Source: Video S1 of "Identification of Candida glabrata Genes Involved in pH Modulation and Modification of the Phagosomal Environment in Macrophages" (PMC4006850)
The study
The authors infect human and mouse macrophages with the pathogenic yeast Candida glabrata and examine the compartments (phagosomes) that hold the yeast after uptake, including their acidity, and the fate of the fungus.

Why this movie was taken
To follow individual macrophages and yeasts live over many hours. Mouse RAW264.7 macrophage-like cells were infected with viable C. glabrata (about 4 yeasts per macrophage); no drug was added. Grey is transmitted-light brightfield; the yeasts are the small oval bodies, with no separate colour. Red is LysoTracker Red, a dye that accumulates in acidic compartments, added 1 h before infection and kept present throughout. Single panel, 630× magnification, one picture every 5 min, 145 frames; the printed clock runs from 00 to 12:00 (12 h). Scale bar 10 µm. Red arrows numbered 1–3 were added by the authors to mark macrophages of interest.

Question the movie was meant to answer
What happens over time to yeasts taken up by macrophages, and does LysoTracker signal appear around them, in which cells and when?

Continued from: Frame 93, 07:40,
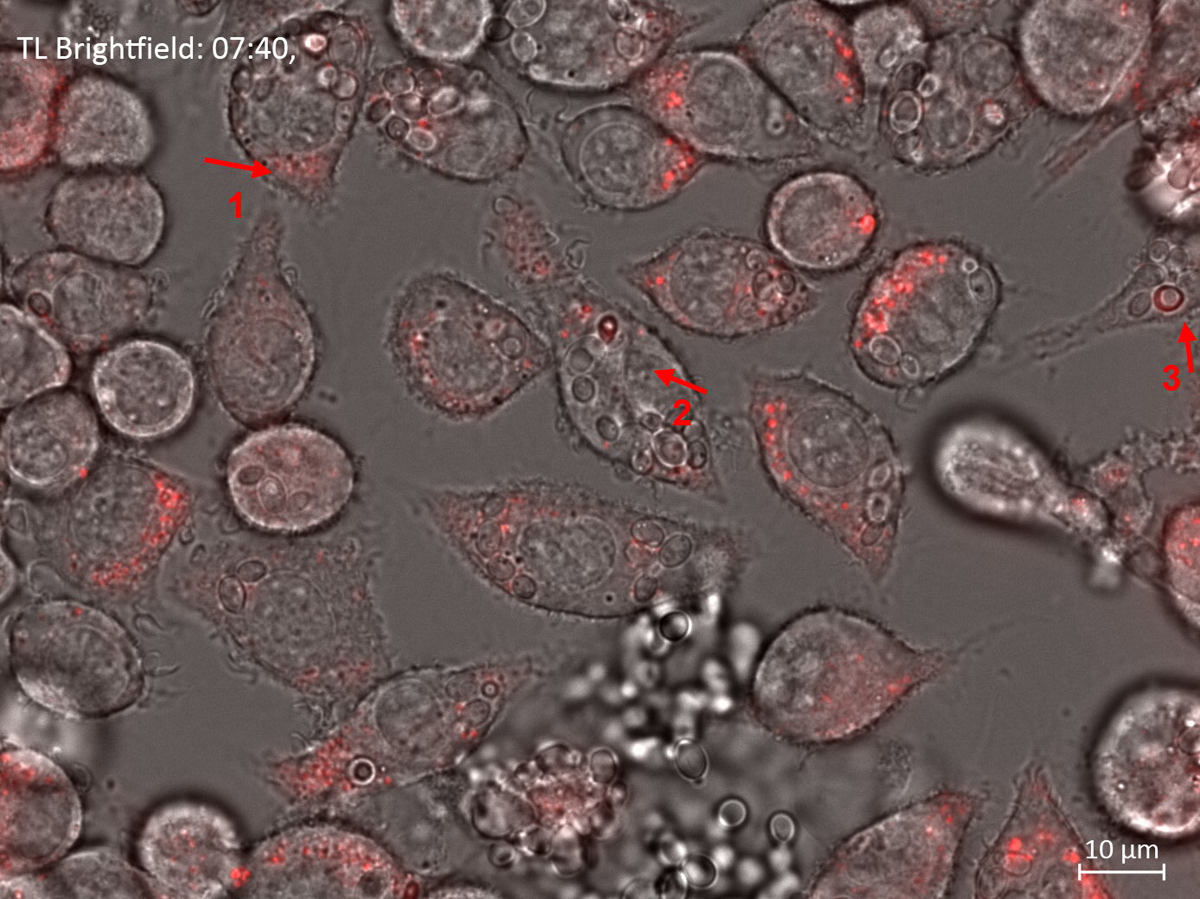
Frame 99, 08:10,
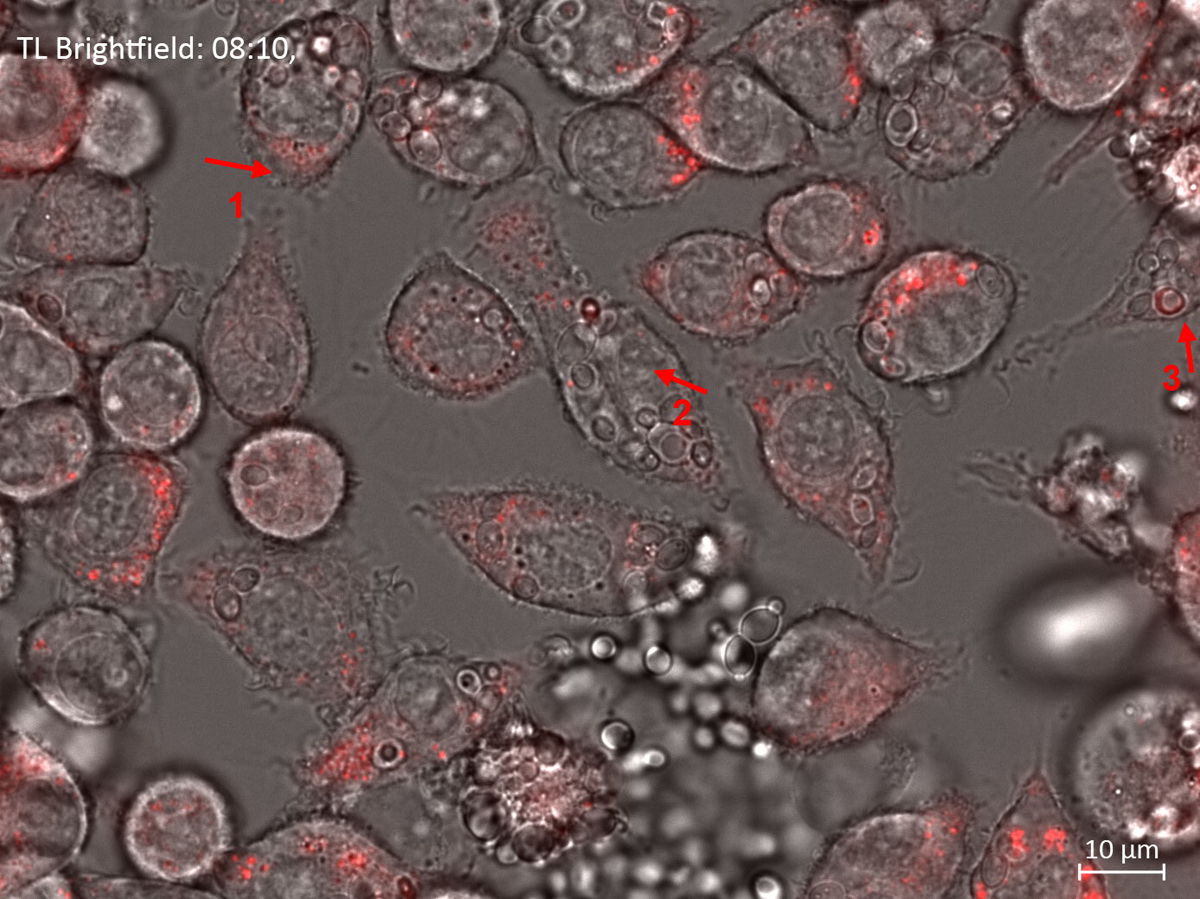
The blebbing macrophage beside the external yeast cluster now looks more likely to be dying. By 07:45 it has contracted into a compact, knobbly ball, and through 08:10 it neither respreads nor divides, unlike a cell blebbing briefly during cytokinesis. Apoptosis is probable, though some of its surface knobs may be attached yeasts. LysoTracker remains concentrated in its centre, so some acidic compartments probably survive, and no yeast release is visible.

A second route is starting at the lower right edge. The yeast-carrying macrophage that rounded at 06:15 never divided there; its LysoTracker signal has fallen by more than half, and from about 07:50 a pale rim spreads beyond its granular centre, suggesting swelling.

The partly detached macrophage's blurred bulk disappears from beside its anchored remnant by 07:50, and a blurred body lies on the opposite side at 08:10. If this is the same cell, it supports passive swinging. The remnant stays lumpy and held by retraction fibres.

Macrophage 2 broadens its narrow process into a flat, puncta-bearing sheet, so it can still spread while carrying yeasts. Its stained oval keeps its size, and macrophage 3's ring persists. LysoTracker across the field has dropped by over a third since 01:20, so modest fading need not mean a local pH rise.

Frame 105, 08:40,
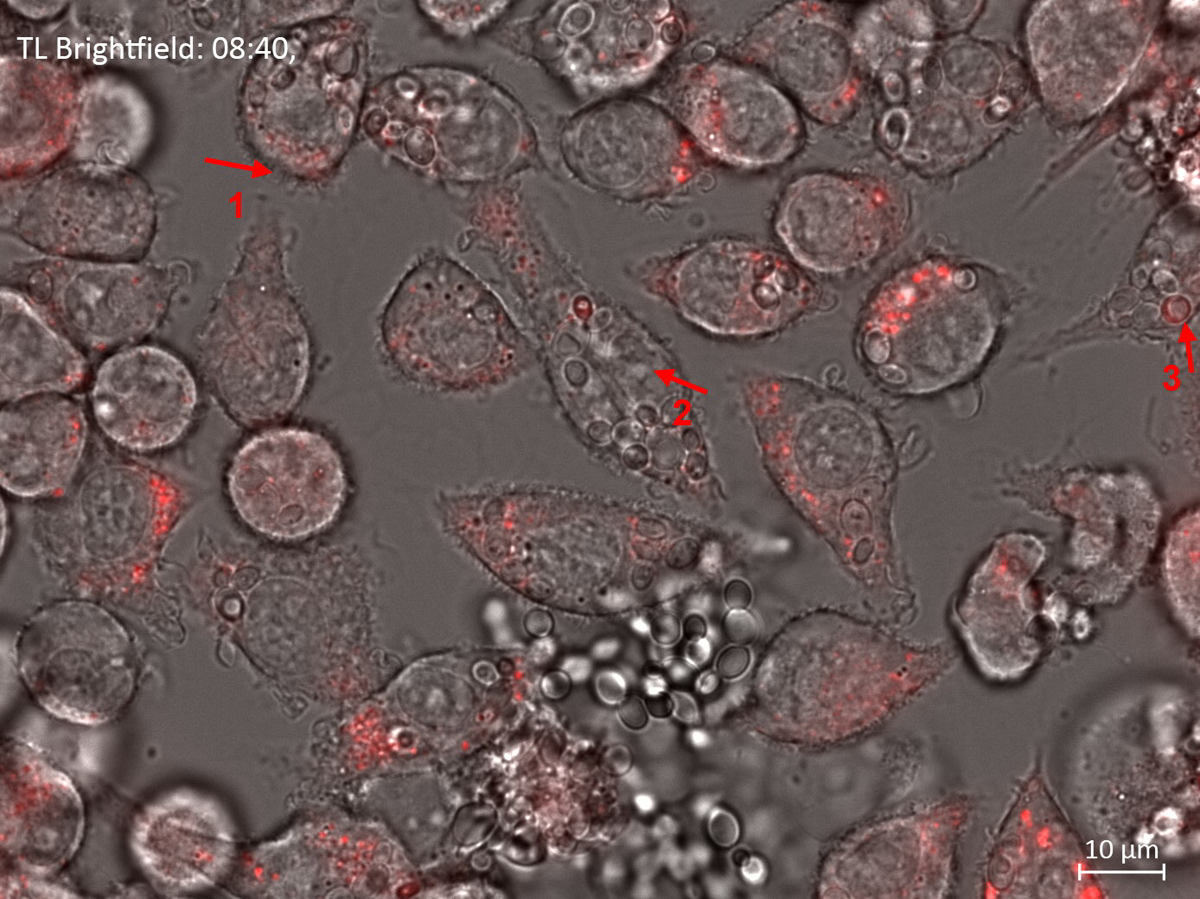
A yeast-carrying macrophage dies by swelling at the lower right edge. By 08:35 the cell that rounded earlier is a broad, pale, clear-rimmed ghost around a granular remnant, with little LysoTracker left and yeasts still lying in it. Loss of acidic compartments with swelling fits lytic membrane failure, and it happens away from the visible external cluster; the yeasts are not seen to burst out.

The partly detached macrophage, by contrast, recovers its hold on the substrate, and the lumpy remnant beside it respreads, so neither was dying. The blurred body descends into focus by 08:25 as a smooth oval, sends out angular protrusions by 08:35, then draws back into a bean shape by 08:40, while the remnant unfolds into a curved sheet. Each body contains LysoTracker signal and moves its own edge, so my reading of one cell with an anchored remnant now looks doubtful: they may be daughters of a delayed division, or two cells that were stuck together. A few yeasts lie between them.

The blebbed macrophage by the external cluster still has not respread, which keeps probable death open. Macrophage 2's stained oval and macrophage 3's ring persist while most neighbouring yeasts stay dark, so selective staining has lasted hours in macrophage 2 and nearly two in macrophage 3.

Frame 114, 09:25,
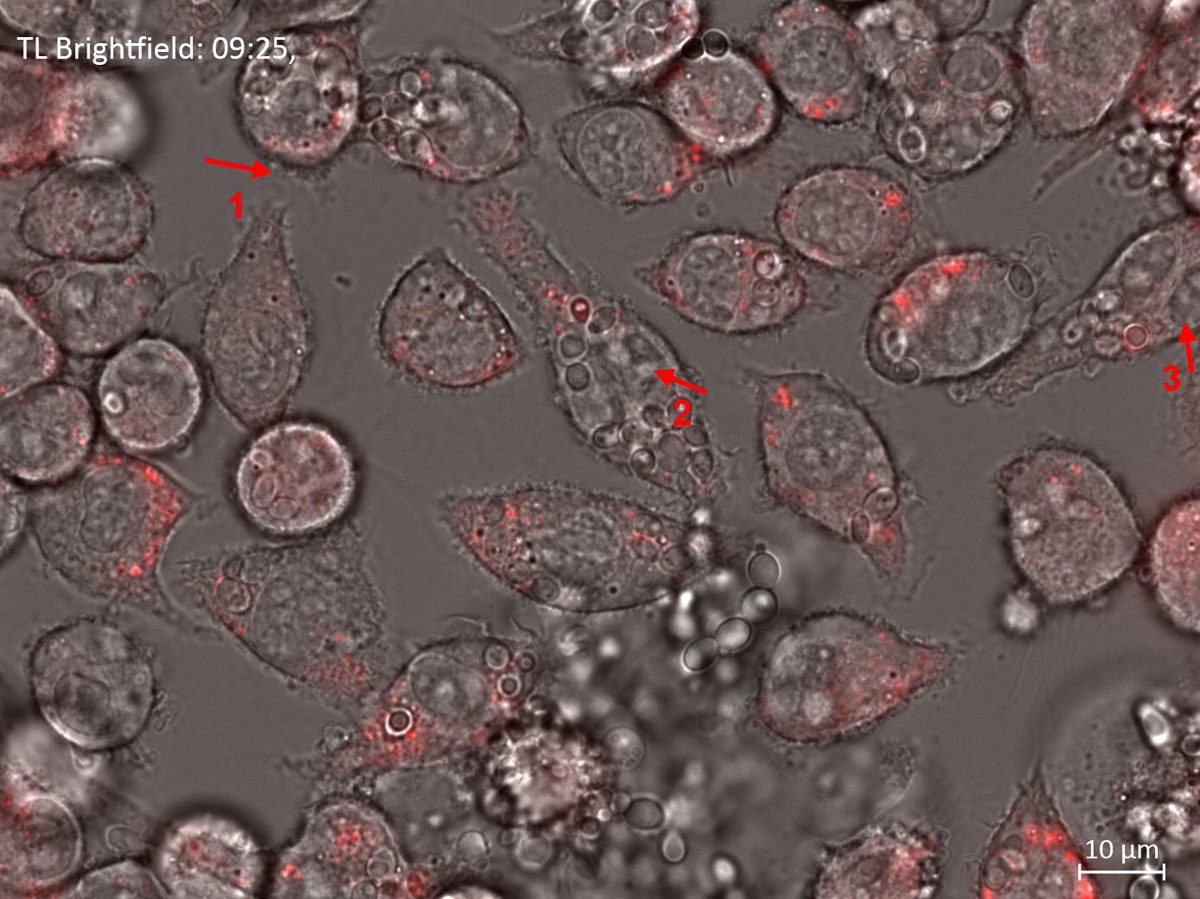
The two bodies below macrophage 3 have become a single macrophage, much as macrophage 2's halves did. One rounds into a ball by 08:50 while the other stretches toward it, with yeast-sized ovals at their meeting point. By 09:00 they look continuous, and by 09:10 they form one broad cell with no visible boundary and a small blurred knob attached. Their link was probably a cytoplasmic bridge, so this is either a regressed furrow or a single constricted cell respreading; my two-separate-cells reading is now weaker, though fusion or overlap remains possible.

The cell above macrophage 3 that began blebbing at 07:20 is now a clump of blebs and fragments, so death is near certain, with an apoptosis-like course. The blebbed macrophage beside the yeast cluster stays a spiky ball and its LysoTracker signal fades, consistent with dying cells losing acidic compartments, although focus may contribute. Many nearby free yeasts blur or leave the focal plane without visible uptake, while one chain of about four stays attached.

Macrophage 3 spreads further into view with its ring intact, and around 08:55 a second, smaller dye-stained body shows beside it. Macrophage 2 keeps its stained oval; surrounding yeasts remain mostly dark, even where lysosomes crowd beside them.

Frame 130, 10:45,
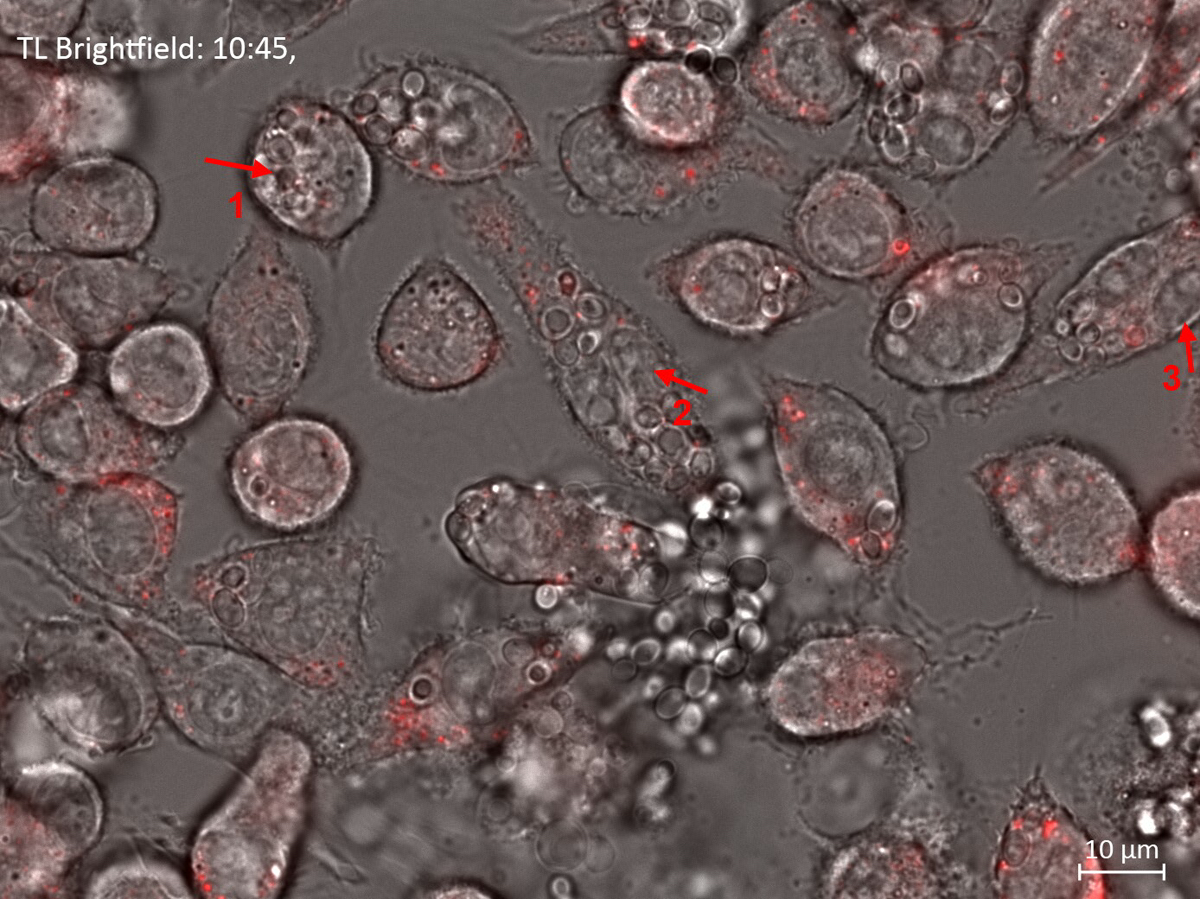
The elongated macrophage below macrophage 2 probably loses viability here, beside the growing external yeasts. It is still ruffled at 09:25, then by 09:50 its granular contents pull inward while a smooth, clear membrane balloons past them. From 10:05 to 10:45 it keeps that blistered outline, with little rearrangement of its contents. Detachment of the membrane from its actin cortex would explain this and fits lytic injury, but some LysoTracker puncta remain, so complete lysis is unproven. Whether yeasts inside or outside caused it is a guess.

Its neighbour across the cluster contracts differently, blebbing at 09:50 and becoming a compact oval with retraction fibres by 10:05; it neither divides nor respreads. The earlier blebbed macrophage becomes more blurred and dimmer, consistent with disintegration, and the fragmented cell above macrophage 3 leaves only vesicles and debris.

Macrophage 1 draws in its spread edge and rounds around its packed yeasts by about 10:10. Many more free yeasts are visible, through budding and movement into focus. Macrophage 2's stained body persists. Macrophage 3's ring looks narrower by 10:45, either because the yeast shrinks or because the plane cuts it off centre. Most yeasts stay dark. The rejoined macrophage below macrophage 3 remains one cell.

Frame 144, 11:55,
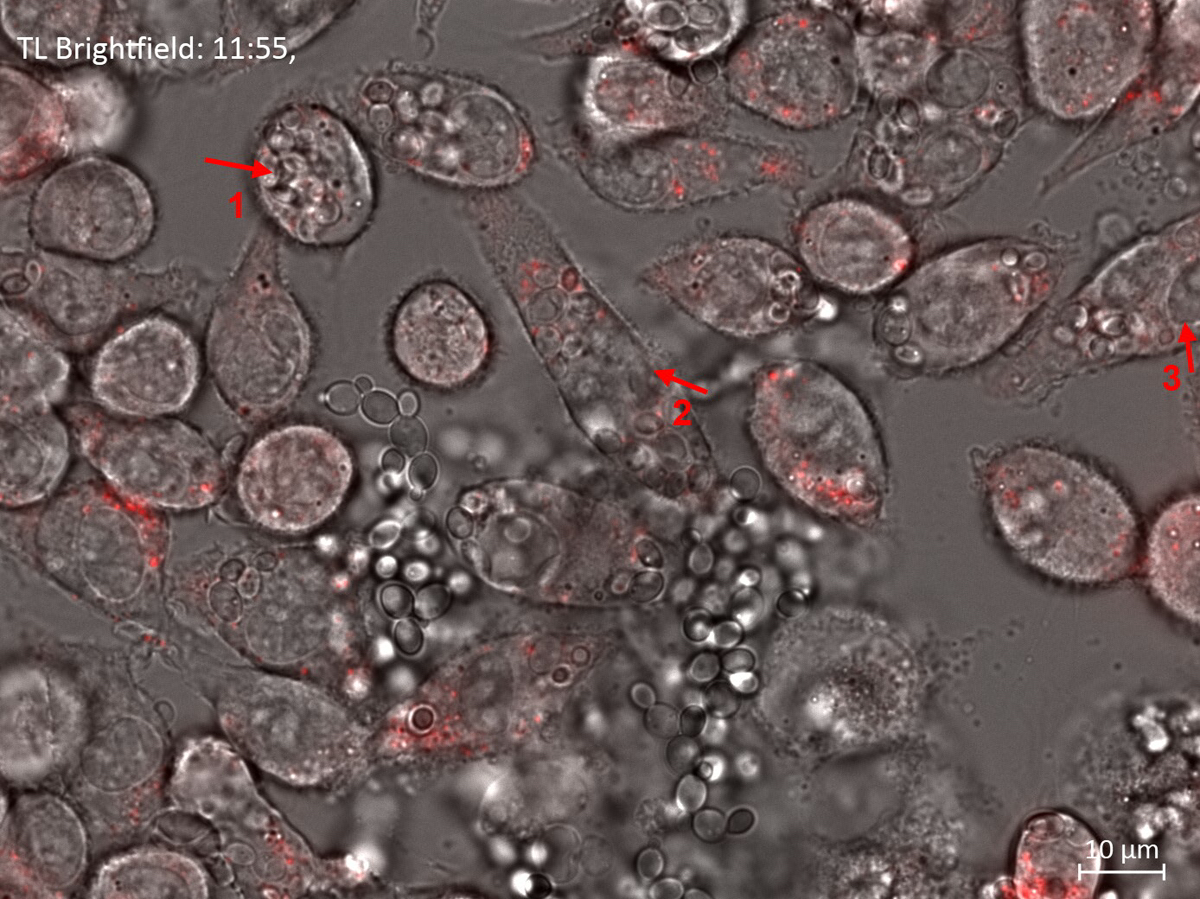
The contracted macrophage across the yeast cluster now provides another strong case of host cell death. By 10:55, within ten minutes, it has swollen from a compact oval into a broad, granular body and lost about half its LysoTracker signal; by 11:15 three quarters is gone, while a neighbouring macrophage keeps its own. The pale ghost that remains fits membrane failure and lytic death, though a membrane-integrity dye would be needed to prove it. The ballooned macrophage nearby keeps a few puncta, but a clear compartment roughly 12 µm wide with a small round body inside now fills one end, perhaps a swollen nucleus with its nucleolus.

Outside, yeasts form branching chains and spread around both injured cells. Budding contributes, but groups also appear and leave within minutes, so drift and focus add to the increase. No yeast is clearly seen bursting out of a macrophage.

In the LysoTracker-rich cell below, dye crowds around one yeast whose interior stays dark, possibly a late-acidifying phagosome. Macrophage 1 remains packed with yeasts. Macrophage 2 stretches into a smooth spindle and still holds its stained oval, six hours after it appeared. In macrophage 3 the ring narrows to a small dye spot by 11:15 and is then lost, through shrinkage of the yeast or focus.

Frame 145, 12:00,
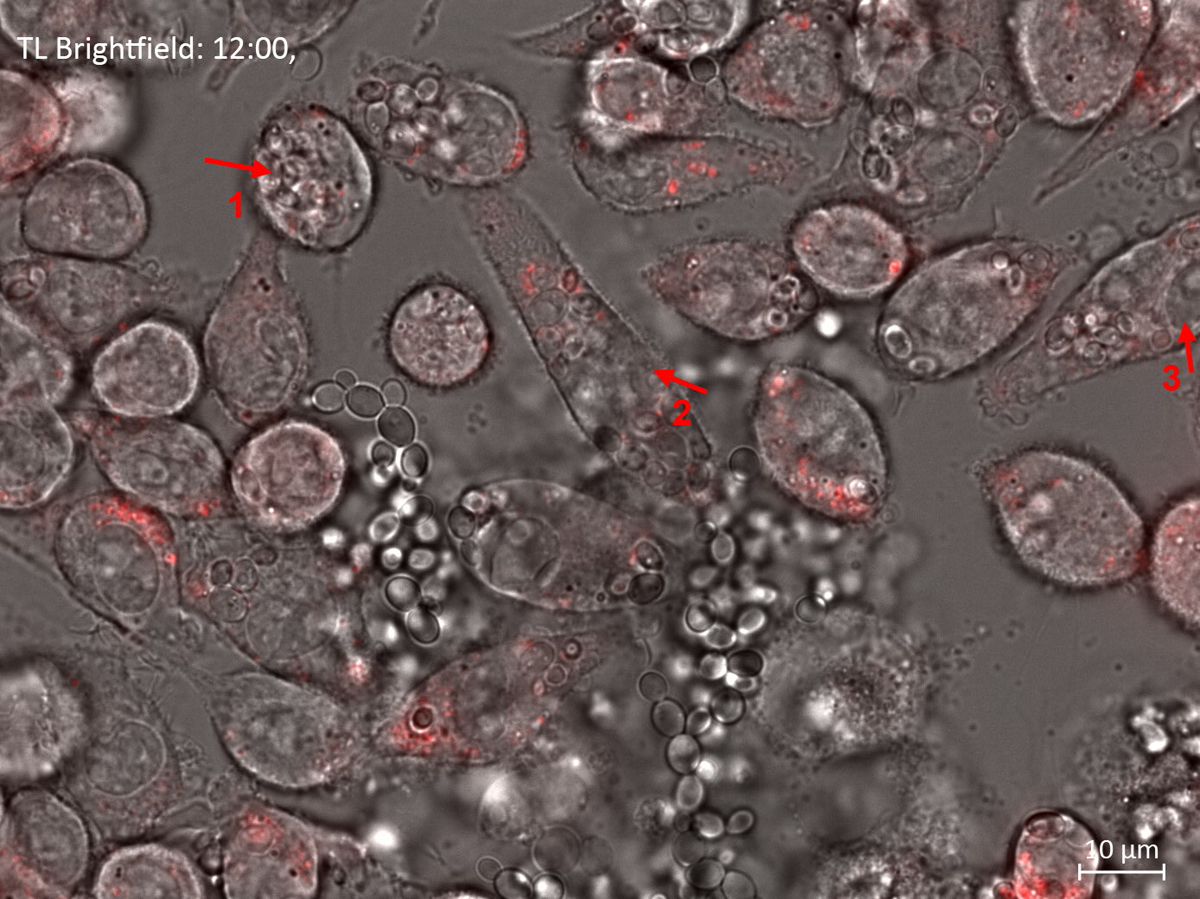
The infected culture ends in a mixed state, with little biological change in these last five minutes. Macrophage 1 stays packed with unstained yeasts, and its neighbour shows a similar cluster more clearly, probably because focus improved. Macrophages 2 and 3 remain spread around many mostly dark yeasts, and macrophage 2 keeps its one stained oval, so a heavy fungal load has not yet destroyed these hosts.

In the LysoTracker-rich cell, acidic puncta still crowd around one small round body without forming a clear, complete ring, so lysosome docking remains as plausible as acidification. LysoTracker across the field is now about a third of its 01:20 level, probably bleaching or dye loss, so late darkness counts for less than early darkness. The pale ghost stays flat and almost free of dye, supporting lytic death. The ballooned macrophage keeps its smooth outline and a few puncta, so its death is still unproven.

Outside, yeast chains shift as groups, which is drift; the 12-hour build-up still indicates budding. Overall, most engulfed yeasts avoid visible, lasting acidification. The bud followed inside macrophage 3 shows that they can replicate there, and the rising numbers in macrophages 1 and 2 fit the same process, although late uptake cannot be excluded.

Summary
RAW264.7 macrophages take up *C. glabrata* within minutes, yet most phagosomes do not visibly accumulate LysoTracker as they would if strongly acidified. At 00 nearly all yeasts were free; by 00:15 many were inside macrophages. LysoTracker stayed mainly in lysosomal puncta, often beside yeasts whose interiors remained dark. Exceptions were a dye-filled yeast in macrophage 1 from about 02:45, a similar one in macrophage 2 from about 05:50, and rings in macrophage 3, one from about 03:55 and probably a second from 06:40. Unstained yeasts replicated inside: in macrophage 3 a bud grew from about 1 to 3 µm between 00:15 and 01:10, and bodies became more numerous in macrophages 1 and 2.

Macrophages divided while carrying yeasts, sharing them evenly or unequally, but some divisions reversed. Uneaten yeasts budded into chains by 03:10 and multilayered clusters by 06:15. Several hosts probably died: two blebbed from 07:20–07:35, one of which fragmented, and two swelled into pale ghosts, by 08:35 and 11:15. Many heavily loaded macrophages still looked intact at 12:00. No yeast was clearly seen bursting from a host.

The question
The movie answers this largely. Most engulfed yeasts stay without strong LysoTracker signal for hours (03:10, 06:15), and at least one multiplied in that state. Signal appears in a few, minutes to hours after uptake. The rings in macrophage 3 (04:10, 08:10) best fit acidified phagosomes around yeasts with intact walls. The filled yeasts in macrophages 1 (03:10) and 2 (06:15) best fit dead or damaged ones: macrophage 1's turned granular before staining, then shrank and paled by about 07:05, and LysoTracker is known to penetrate dead *C. albicans* but to stay around live ones (PMC4324242). Macrophage 2's oval stayed stained to 12:00; macrophage 3's ring narrowed and was lost after 11:15. Killing remains inferred, since nothing here reports viability. LysoTracker does not measure pH, and its overall signal fell to about a third by 12:00, so late darkness is weak evidence. Late uptake may contribute to the rising numbers in macrophages 1 and 2.

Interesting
1. Neighbouring phagosomes in one macrophage differ. Macrophage 1 holds one stained and several dark yeasts (03:10), and macrophage 3's rings formed hours after uptake. Acidification may depend on each yeast's viability, or failure to acidify may let it live. A yeast viability reporter combined with a ratiometric pH probe on the yeast wall, plus mixtures of live and killed yeasts, would show which comes first.

2. Cytokinesis fails in some yeast-laden macrophages. Macrophage 2's halves rejoined by 05:10 after a small oval, probably a yeast, lay in their neck. A cell near the upper edge cleaved at 05:15, kept yeasts across its junction, rejoined by 06:35 and then showed two nuclei. A pair below macrophage 3 merged by 09:10, with less certain origin. *C. albicans* hyphae spanning both daughters are linked to the same failure, rarely seen with yeast forms (PMC3430961). Yeast in the bridge may block abscission. Membrane and nuclear markers, with failure rates scored by whether a yeast or bead lies in the bridge and in uninfected cells, would test this.

3. Hosts died in two ways, blebbing and swelling, and not only beside the external cluster: the ghost at 08:35 carried yeasts and lay at the field edge. Meanwhile packed macrophage 1 looked intact, so load alone does not predict death. In human macrophages *C. glabrata* was reported to burst hosts only after 2–3 days (PMC12977481), so causes other than fungal load are possible, including medium depletion or imaging stress. Membrane-integrity and caspase reporters, medium replacement, removal of free yeasts and uninfected imaged cells could separate these.

